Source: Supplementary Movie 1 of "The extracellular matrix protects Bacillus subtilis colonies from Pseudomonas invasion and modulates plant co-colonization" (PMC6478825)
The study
The authors grow two plant-associated bacteria, Bacillus subtilis 3610 and Pseudomonas chlororaphis PCL1606, side by side on agar and on melon plants, and test what the Bacillus extracellular matrix and other factors do in their interaction.

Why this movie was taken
It is the wild-type pair, to be compared with a Bacillus mutant lacking matrix. PCL1606 constitutively expresses DsRed (red); wild-type 3610 expresses CFP (cyan). The two were spotted a few millimetres apart on thin LB agar at 30 °C and imaged by time-lapse confocal microscopy through the agar from below, as z stacks every 30 min. The frames look like smooth 3D surface renderings of part of each colony edge, apparently seen from the side, so single cells are not shown; the rendering and viewing angle are not described for the movie. Single panel, PCL1606 left, 3610 right. The printed clock runs from 34.0 to 59.5 h; its zero is not defined. The scale bar is unlabelled (100 µm in the related figure). The agar surface sinks during imaging, so vertical drift may not be colony movement.

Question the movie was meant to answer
How do the edges and shapes of the two colonies change over time, and how are they arranged relative to each other?

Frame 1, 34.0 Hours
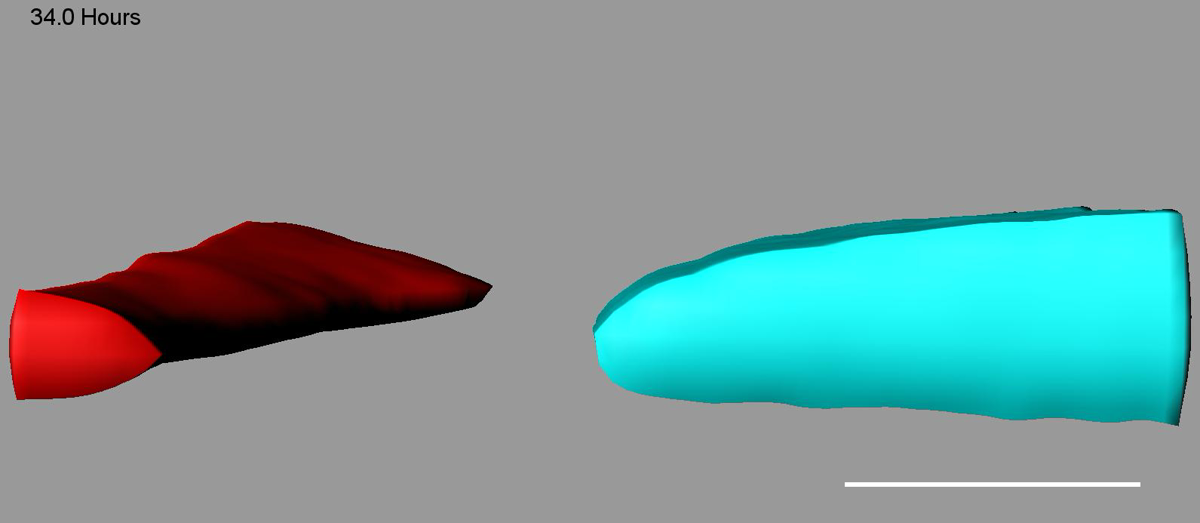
Two colonies are growing toward each other on agar but have not yet met. Each is a crowd of dividing cells fed from the agar below, so its margin advances through growth at the edge and, where cells can move, by spreading. In B. subtilis 3610, other work shows that some cells secrete a shared matrix of exopolysaccharide, TasA amyloid fibres and the BslA surface coat, which binds the colony together and can limit entry by other bacteria. P. chlororaphis PCL1606 is a motile competitor known for secreted antimicrobials. The experiment asks what happens when these margins meet while Bacillus can still make matrix. This wild-type pair cannot show the matrix's role alone, and CFP and DsRed mark cells, not matrix.

At 34 h, the Bacillus margin is already a thick, blunt, rounded front, while the Pseudomonas margin is thinner and tapers to a wedge, perhaps because its cells spread in a shallower layer. The Pseudomonas front runs obliquely through the volume, so its far end lies much closer to Bacillus than its near end. The flat end faces are where the imaged volume cuts the colonies. A signal-free gap remains, which could still hold diffusing metabolites or sparse cells below the rendering threshold.

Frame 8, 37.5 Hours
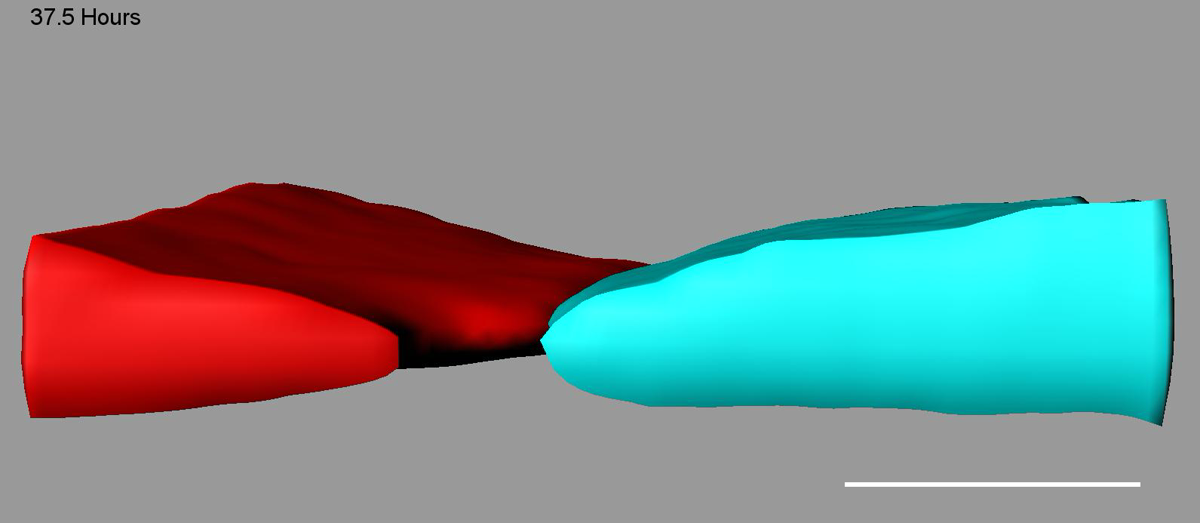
Pseudomonas is now doing nearly all the advancing, while the Bacillus margin roughly holds its ground. The near part of the DsRed front moves forward throughout, about 80 µm in 3.5 h if the bar is 100 µm, and the colony behind it thickens by more than half. Cells are therefore accumulating as well as spreading, probably through division with some contribution from motility. This suggests the thinness noted at 34 h partly reflected a young edge.

The CFP front extends slightly in the first hour, then only fluctuates, and its thickness barely changes. Matrix-bound cells, local nutrient depletion or Pseudomonas metabolites could each restrain it. Because its near edge stalls with a gap still ahead, physical contact there cannot be the cause.

The far part of the Pseudomonas front now passes behind Bacillus in this view. The colonies may be touching there, but overlap along the line of sight does not demonstrate contact or invasion. The near gap has narrowed to roughly 50 µm.

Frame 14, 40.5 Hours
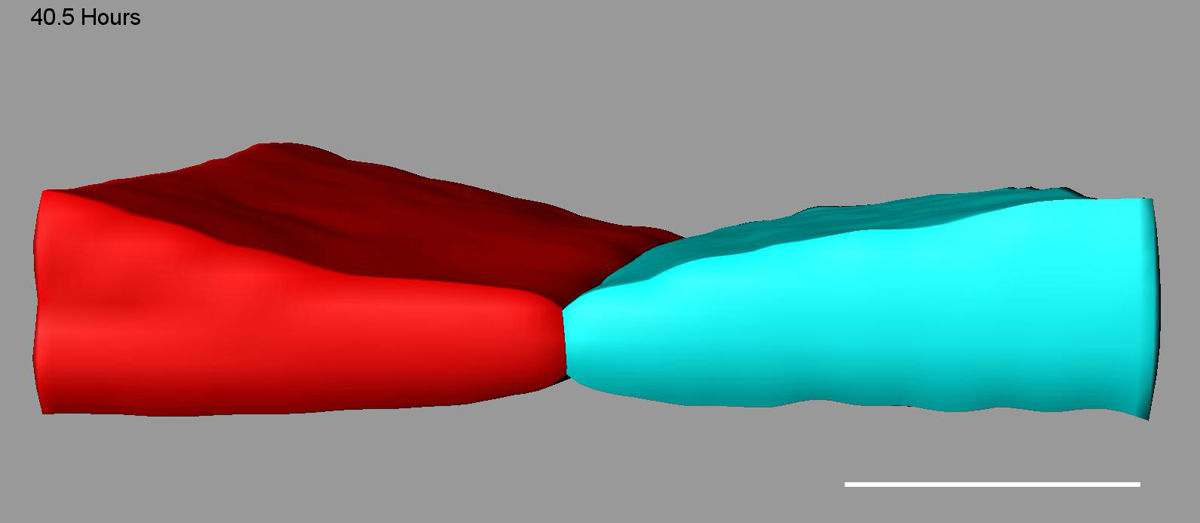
The two colonies meet along their near edges by 39.0 h, and Pseudomonas does most of the closing. Its front covers about 45 µm in 1.5 h (if the bar is 100 µm), at least as fast as before, so nothing diffusing from Bacillus visibly slows its approach. The Bacillus edge fluctuates without a clear net advance.

At contact, Pseudomonas brakes sharply. The boundary then creeps only about 10 µm toward Bacillus in 1.5 h, within the earlier jitter of the CFP edge. Pseudomonas keeps gaining biomass, however: its tapered front becomes blunt, its rear thickens by about a quarter, and the contact face grows taller, from roughly 14 to 23 µm. Blocked ahead, dividing cells probably pile up behind the junction.

Bacillus keeps its thickness and shows no obvious retreat. A cohesive matrix-bound margin could resist entry, but crowding or nutrient depletion could also stop the front. The sharp boundary shows no bulk mixing, though smoothed surfaces could hide small gaps or scattered invading cells.

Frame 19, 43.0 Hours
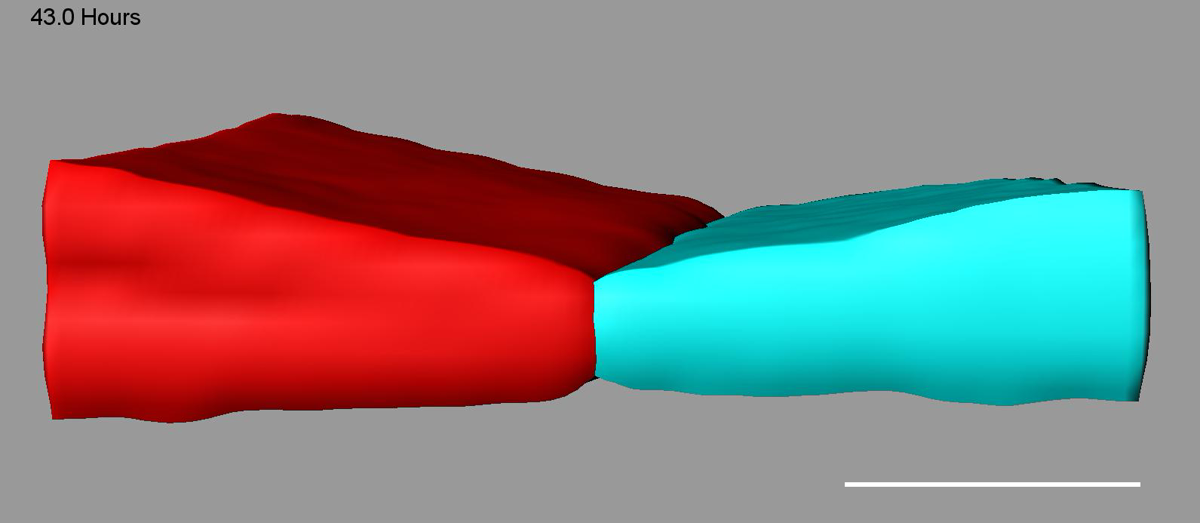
Pseudomonas is slowly taking ground along the contact line. The near boundary moves toward Bacillus in every frame, about 10 µm in 2.5 h (if the bar is 100 µm). That is several times slower than the approach before contact, but too consistent for edge jitter, so the creep I treated as doubtful at 40.5 h now looks real, and Bacillus is ceding a little space.

Much of the Pseudomonas growth still goes into height. Its rear thickens by about 15%, and the contact face grows from roughly 22 to 32 µm. Continued division behind a resisting neighbour would probably press on the junction as well as pile cells up.

Bacillus keeps nearly the same thickness farther back, and its margin stays continuous. Its cells may be compacted or pushed back, or lost or dimmed at the edge; smoothed surfaces cannot separate these. The boundary remains sharp, consistent with a cohesive matrix yielding slowly as a body, with no visible bulk penetration.

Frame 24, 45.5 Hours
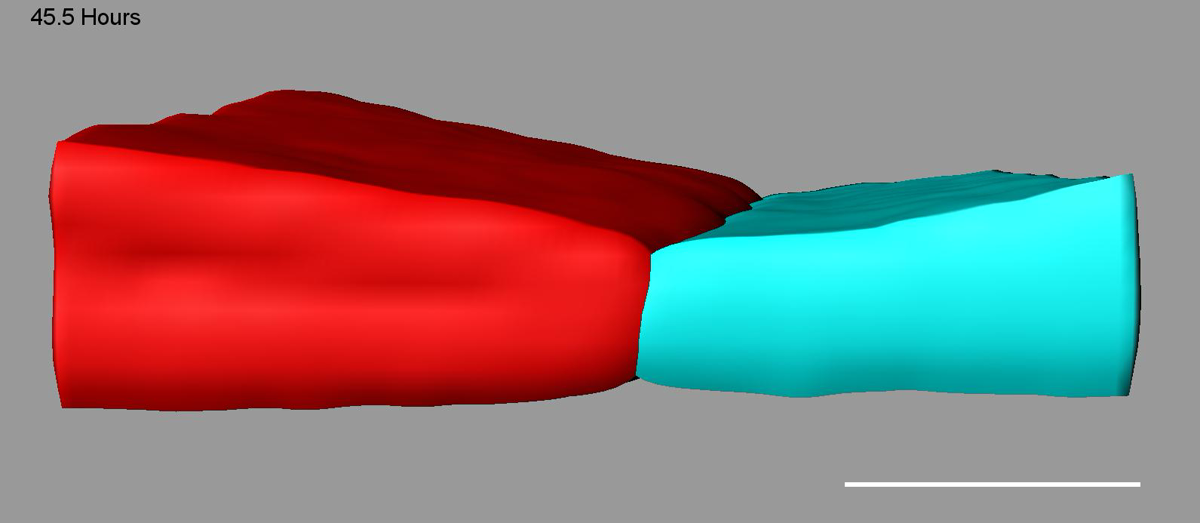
Pseudomonas is pushing the junction into Bacillus about twice as fast as before: the contact line moves roughly 14 to 19 µm in 2.5 h (if the bar is 100 µm), forward in nearly every frame along its whole height, and the far boundary shifts similarly. Its biomass gain has moved toward the front: the forward half thickens by about a fifth and the contact face grows from roughly 32 to 43 µm, while the rear barely thickens. Perhaps the older interior is running short of nutrients or oxygen.

From 44.5 h the boundary tilts, with the upper Pseudomonas front leading and leaning slightly over Bacillus. The Bacillus margin therefore now yields unevenly with depth. If the upper side faces air, resistance may be weaker away from the agar.

Bacillus thickens only slightly, by about 5%, and only within about 40 µm of its receding edge; farther back it is unchanged. Some cells may therefore be crowded back from the junction, but local growth could do the same, and selective edge death remains possible. The interface stays sharp, without visible bulk mixing.

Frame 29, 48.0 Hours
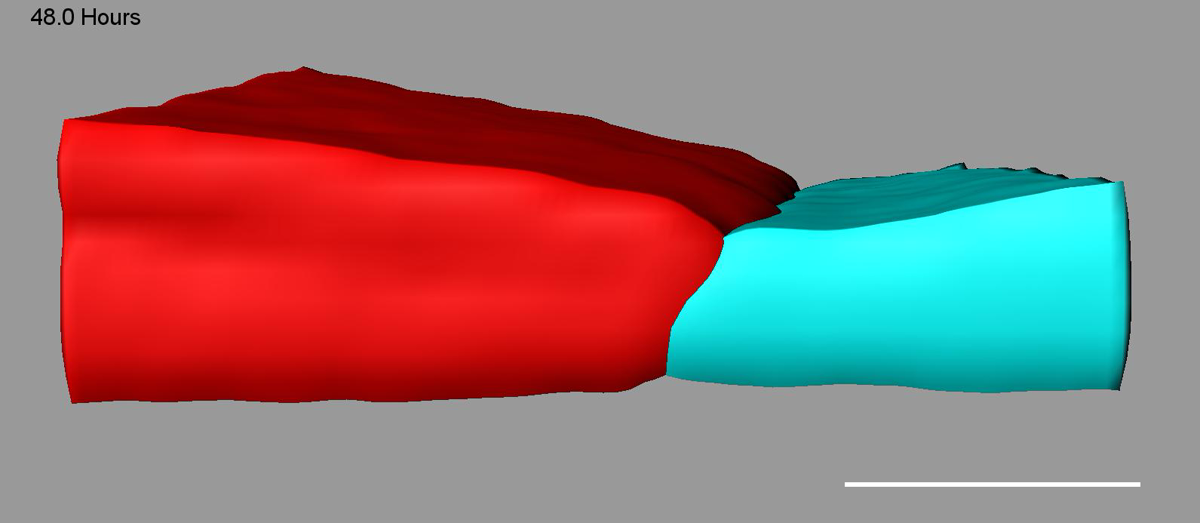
Pseudomonas is now driving into the upper Bacillus layers rather than pushing the whole margin back evenly. The upper contact line advances in every frame, about 25 µm in 2.5 h (if the bar is 100 µm), while the base gains only about 10 µm, so the Pseudomonas overhang grows from roughly 5 to 20 µm. The far upper boundary advances less, about 13 µm.

The forward DsRed region thickens by about 15%, against about 6% at the rear, so growth still favours the front. If the upper side faces air, better oxygen supply there and weaker resistance could together drive the overhang.

Bacillus keeps a foot beneath the nose, about 30 µm high where the colony stood more than 50 µm before. Pseudomonas therefore occupies depth that Bacillus filled, rather than lying on an intact colony. Matrix adhesion to the agar might hold the foot. Just ahead of the nose Bacillus is 5–10% thicker than before contact reached it, so some cells may be pushed together there, but this bulge is far too small to hold the lost margin. The rest may be compacted, pushed out of the volume, killed or dimmed. The interface remains sharp, with no visible bulk penetration.

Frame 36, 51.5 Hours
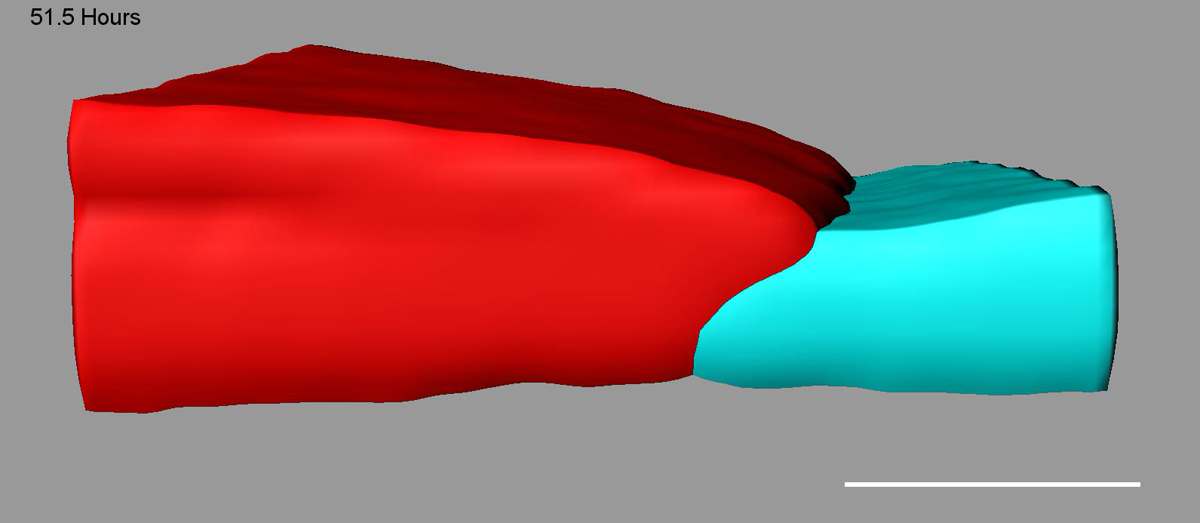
Pseudomonas is now replacing the upper Bacillus layers while a basal Bacillus foot holds. The near upper contact line advances steadily, about 32 µm in 3.5 h (if the bar is 100 µm). The base gains only about 9 µm, mostly by 49.0 h, then nearly stops, so the overhang doubles from roughly 20 to 40 µm and Bacillus is left as a sloping wedge beneath the nose.

Pseudomonas still thickens by about 10% at both rear and front, so continued growth probably supplies the push, and the earlier front bias has faded. The basal hold could reflect matrix adhesion, or simply poorer Pseudomonas growth or movement there.

The slight Bacillus bulge ahead of the nose, about 6% at 49 h, is gone by 51.5 h although the nose keeps advancing, so simple pile-up cannot explain the lost space. Compaction, displacement out of the volume, killing or CFP dimming remain possible. The sharp interface still shows no bulk mixing.

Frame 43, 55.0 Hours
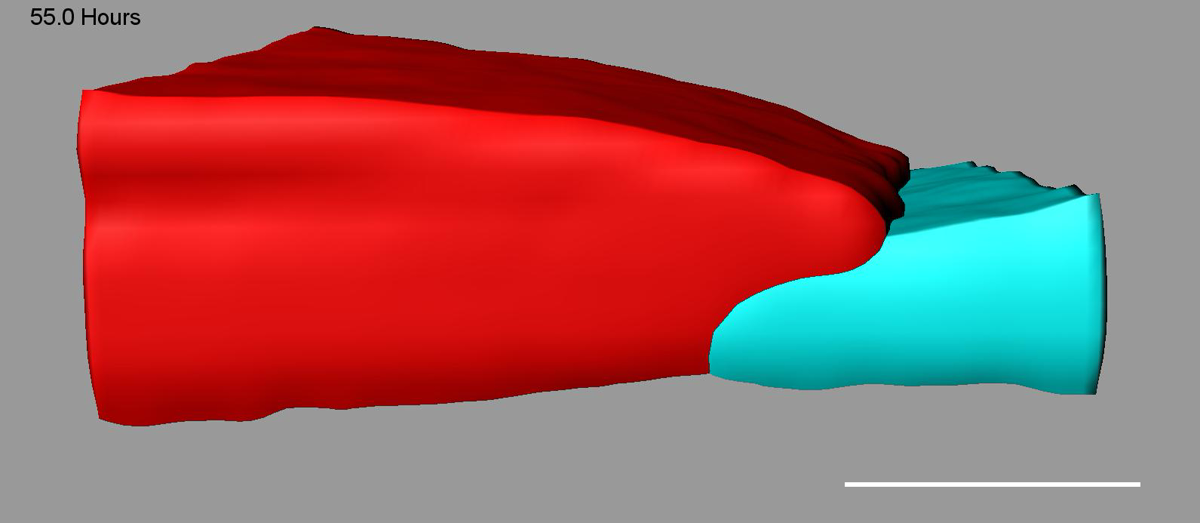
Pseudomonas keeps sliding over the Bacillus foot while its base holds. The near upper contact line advances at a steady pace, about 23 µm in 3.5 h (if the bar is 100 µm), slower than before, and the far boundary gains nearly 20 µm. The base moves another 7 µm or so by 53 h, then stops, and the overhang reaches about 60 µm.

The DsRed nose becomes blunt and its underside flattens, so the sloping Bacillus wedge becomes a shelf roughly 30–40 µm thick. Parts of this shelf already covered lose a further 10–15% of their height, so Pseudomonas still takes ground downward, but far more slowly than forward, as if resistance rises with depth. Firmer attachment or denser matrix in basal Bacillus could do this; faster Pseudomonas growth near air could too.

Pseudomonas still thickens, by about 7–10%, so growth probably still drives the advance. Bacillus ahead of the nose does not thicken and may thin by 5–8%, which argues further against pile-up and leaves the fate of its upper layer unresolved. No bulk mixing is visible.

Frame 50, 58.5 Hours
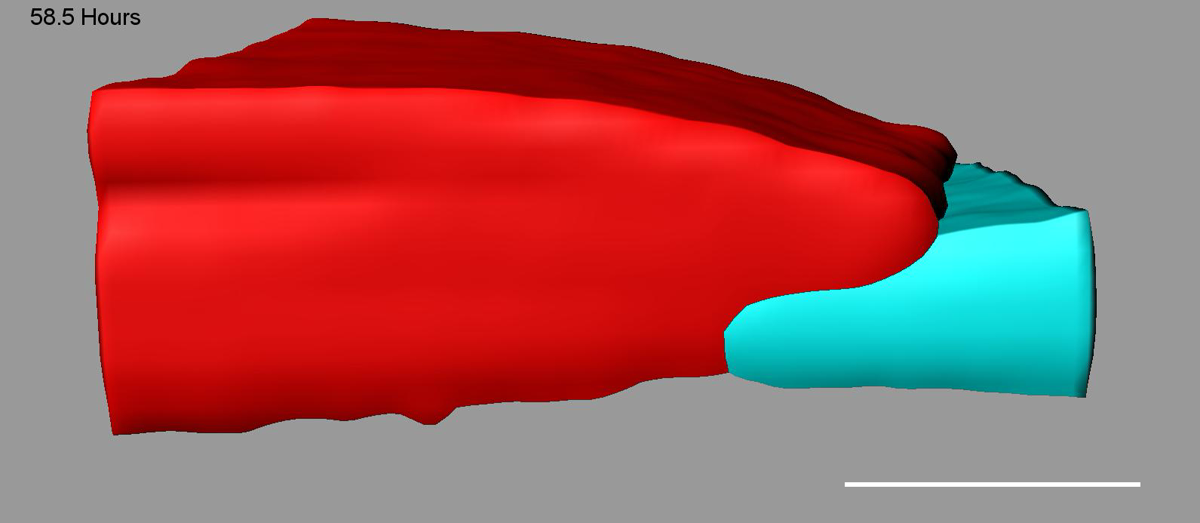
Pseudomonas keeps overgrowing the Bacillus foot, but its advance is losing speed. The near upper contact line moves about 17–18 µm in 3.5 h (if the bar is 100 µm), against 23 and 32 µm in the two intervals before, and the far boundary gains about 16 µm. The movement is still steady, so the front is slowing rather than stopping. Pseudomonas thickens by about 10% toward the front; the roughly 5% gain at the rear is little more than the fluctuation of its ragged underside. Growth therefore probably still supplies the push. Dwindling nutrients could weaken it; accumulated resistance from Bacillus could also contribute.

The Bacillus base moves only about 5 µm, close to its jitter, so the overhang reaches roughly 70 µm. The buried shelf becomes slightly thinner and flatter, with a blunt tip, but persists. Pseudomonas therefore covers these cells without quickly clearing them. CFP is long-lived, however, so its signal does not prove they are alive or growing. Bacillus ahead of the nose gains no thickness, and no bulk mixing appears.

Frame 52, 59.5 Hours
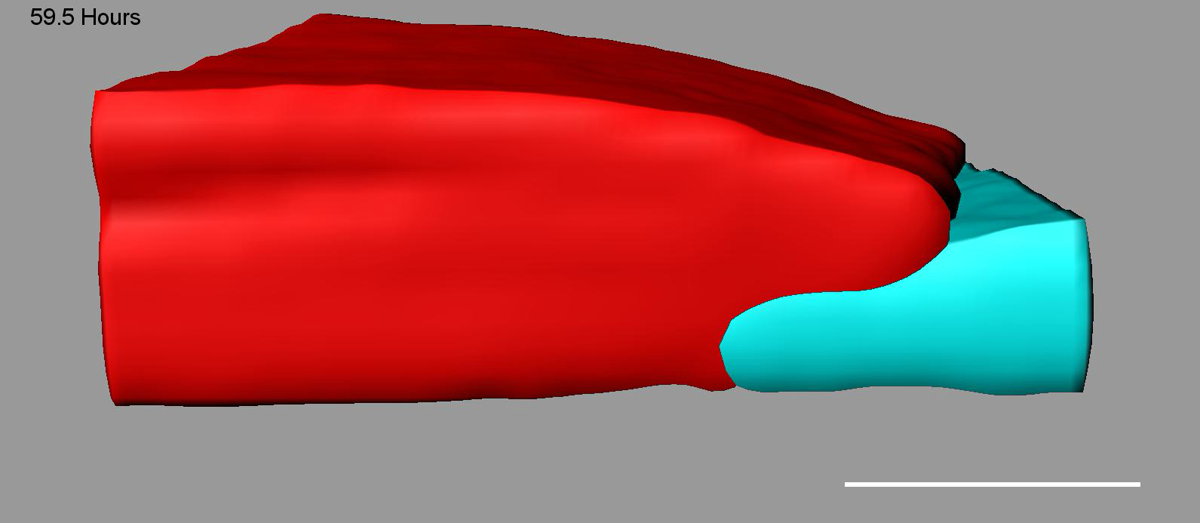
Pseudomonas is still sliding over the Bacillus foot as the movie ends, while the buried foot holds. The near upper contact line advances about 4 µm in 1 h and the far boundary about 3 µm (if the bar is 100 µm), fitting the continued slowdown. The Bacillus base shifts by no more than its jitter, so the overhang reaches nearly 80 µm; the shelf beneath keeps its thickness of about 30 µm.

The DsRed rear loses about 8% of its thickness, entirely from an underside that turns flat while its top holds. With sinking agar, cropping or weaker signal there is likelier than sudden biomass loss.

Overall, Pseudomonas meets a resistant margin, slows, thickens, and takes over the upper part of it. Bacillus loses upper territory but keeps a sharply bounded basal layer. Matrix adhesion could explain that hold, but the wild-type pair alone cannot test it.

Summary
*Pseudomonas* and *Bacillus* begin apart, each a dividing population supplied by shared agar. From 34 h *Pseudomonas* does nearly all the advancing, and the near edges meet by 39 h. Contact sharply slows its front while its colony keeps thickening, to about three times its initial rear height by 59.5 h, nearer four times if the shrinking view is a change of scale. Blocked, growing cells probably pile up and press on the junction.

*Bacillus* yields slowly from about 40.5 h, then unevenly. From 44.5 h the upper *Pseudomonas* front leads; by 48 h it overhangs *Bacillus*, and by 55 h it covers a basal shelf. The base nearly stops while the upper front continues, slowing after 51.5 h, to an overhang of nearly 80 µm (if the bar is 100 µm).

Both cut ends drift inward, narrowing the rendered volume by about 15%, so my distances are approximate. Corrected for that, *Bacillus* away from the contact keeps its thickness until about 50 h, then thins by up to 10%, and the late slowdown remains. A cohesive, anchored matrix could explain the resistance, but the movie does not show matrix.

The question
The movie answers this clearly for the rendered near edges, and partly for the whole colonies. The wedge-shaped *Pseudomonas* edge advances toward a blunt, nearly stationary *Bacillus* edge (34.0 h). They then abut along a narrow, sharp face (40.5 h). *Pseudomonas* becomes taller and its upper front leans into the upper *Bacillus* layers (48.0 h), then extends as a rounded nose above a *Bacillus* shelf (55.0 and 59.5 h). *Bacillus* loses upper territory but keeps a basal foot.

The colonies end stacked at the junction with no visible bulk mixing. In the paper's matrix-mutant movie, by contrast, separate *Pseudomonas* patches appear within and on a thin *Bacillus* layer, spread, and finally leave almost no CFP in view. This fits reports that matrix protects *Bacillus* from infiltration by *P. chlororaphis* (PMC13505184). It is one pair of each, the mutant movie has no printed clock, and its surfaces look less smoothed, so smoothing could hide scattered invaders in the wild type.

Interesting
1. *Bacillus* yields with depth: after contact its upper boundary retreats more than twice as far as its base. Basal cells may be better anchored, or *Pseudomonas* may grow better near air. The pattern is clear, the cause uncertain. Matrix reporters, separate *eps*, *tasA* and *bslA* mutants, and varied oxygen would help separate these.

2. *Bacillus* barely expands before near-edge contact, creeping at most about 3 µm/h, while *Pseudomonas* advances at 20–30 µm/h. The mutant *Bacillus* margin does move forward before contact, about 75 µm while *Pseudomonas* covers about 115 µm, so neighbouring *Pseudomonas* alone need not halt it; age and spacing may differ, though. Diffusing inhibitors or nutrient depletion remain possible. PCL1606 can trigger *Bacillus* sporulation through its type VI secretion system, but that needs close cell contact (PMC10100999), so it is a weak explanation for a stall with a gap still ahead. Imaging *Bacillus* alone at the same age, with sporulation reporters and antimicrobial-deficient *Pseudomonas*, would test it.

3. The displaced upper *Bacillus* mostly does not reappear ahead of the nose: a bulge of 5–10% forms there at about 46–49 h, then fades. The lost cells may be killed, compacted, pushed out of view or dimmed. Photoconverted *Bacillus* patches, a dead-cell stain and single-cell sections would reveal their fate, and whether the buried foot is alive.

